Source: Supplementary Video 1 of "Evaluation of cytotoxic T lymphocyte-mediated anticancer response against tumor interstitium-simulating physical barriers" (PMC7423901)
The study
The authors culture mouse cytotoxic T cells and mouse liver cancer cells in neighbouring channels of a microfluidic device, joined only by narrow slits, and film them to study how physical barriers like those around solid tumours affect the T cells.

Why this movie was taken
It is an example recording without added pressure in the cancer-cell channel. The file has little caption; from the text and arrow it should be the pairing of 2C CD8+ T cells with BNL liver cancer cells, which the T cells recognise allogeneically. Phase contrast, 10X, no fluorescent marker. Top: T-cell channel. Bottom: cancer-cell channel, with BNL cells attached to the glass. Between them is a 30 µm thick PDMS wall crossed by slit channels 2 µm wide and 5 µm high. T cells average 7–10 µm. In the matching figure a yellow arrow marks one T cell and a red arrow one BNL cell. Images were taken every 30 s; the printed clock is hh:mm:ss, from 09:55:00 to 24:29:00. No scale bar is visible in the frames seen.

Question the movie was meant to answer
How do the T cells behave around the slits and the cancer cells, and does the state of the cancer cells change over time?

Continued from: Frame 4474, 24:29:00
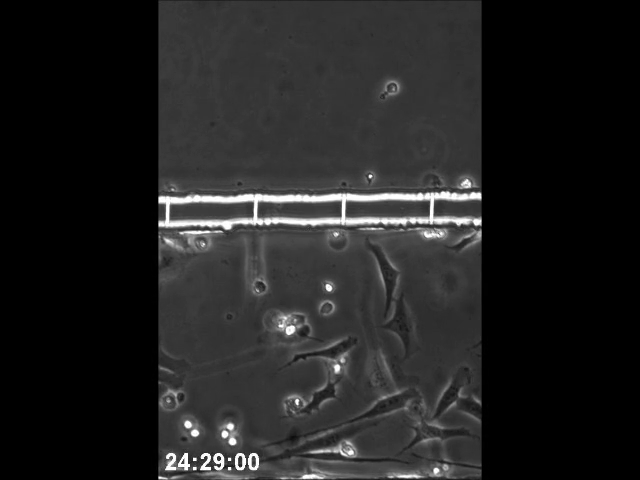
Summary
CD8+ T cells must squeeze through 2 µm slits, find BNL cells and form lethal contacts, while the BNL cells crawl and divide. One T cell gathers at a slit mouth at 10:17 and emerges below by 10:22, a passage of about five minutes. After two hours of contact its BNL target collapses into blebs at 12:21–12:23 and looks lysed by 13:02, fitting granule- or Fas-driven death. The same T cell boards a second target by 12:56, which collapses at 14:52–14:55, and a third by 15:42, dead by 16:47. It is probably also the T cell beside a wall-anchored BNL cell that collapses at 20:03–20:06 and the one that divides at 20:47–20:49. Both daughters board one BNL cell by 22:10, and it collapses at 23:18–23:21. Another T cell makes a separate probable kill (boarding 12:25, blebbing 14:13–14:22). Other T cells reach or patrol the wall without crossing (10:38–12:07, 13:45–14:02, 15:34–15:49), and some contacts end in release. BNL divisions continue throughout, most clearly at 14:19–14:32, 19:58–20:14 and 20:47–22:03. Killing is therefore slow, local and serial, and attached BNL cells remain at 24:29.

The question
Largely yes. T cells reach the wall, crawl along it and stop at slits; one crossing is resolved (10:17–10:22), while another T cell sits at a slit mouth for over an hour, becomes two round bodies and leaves. On the cancer side T cells crawl, attach, shift around the nucleus, let go and move to the next target. Cancer-cell state clearly changes: spread cells round up, detach, bleb and lose refractility within minutes after one to two hours of contact, while unattacked neighbours divide or survive. Repeated contact before collapse strongly suggests T-cell killing but does not prove it: T cells are unlabelled, some deaths lack visible attackers, the lineage is partly hidden along the wall between 18:56 and 19:58, and this movie has no T-cell-free control or pressure comparison.

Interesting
First, one T cell appears to kill serially and then divide, each death following roughly one to two hours of contact. In other solid-tumour models single contacts often fail and sublethal hits add up [PMC8410835], which could explain the delay and why two daughters share the last target. Confidence is high for the first three contacts and deaths, moderate for the lineage and low for the accumulation; calcium and caspase reporters, with labelled T cells, would test it.

Second, a BNL cell points into a slit from about 12:45, and a process lengthens from its far mouth from 14:19 until the cell collapses at 15:54–15:55. BNL cells may extend through slits, obstructing T cells or meeting them early. Confidence is moderate; membrane-labelled BNL cells and confocal imaging would confirm it.

Third, small bright bodies deep in the cancer channel number one at 09:55 and 16:16, two at 19:40 and five by 24:29. One splits in two at about 21:59–22:02, and others enter from the channel's edge around 23:00, so both proliferation and arrival contribute. They may be activated T cells. Confidence is moderate for the split and low for identity; a CD8 label with dye dilution and a viability stain would distinguish these.

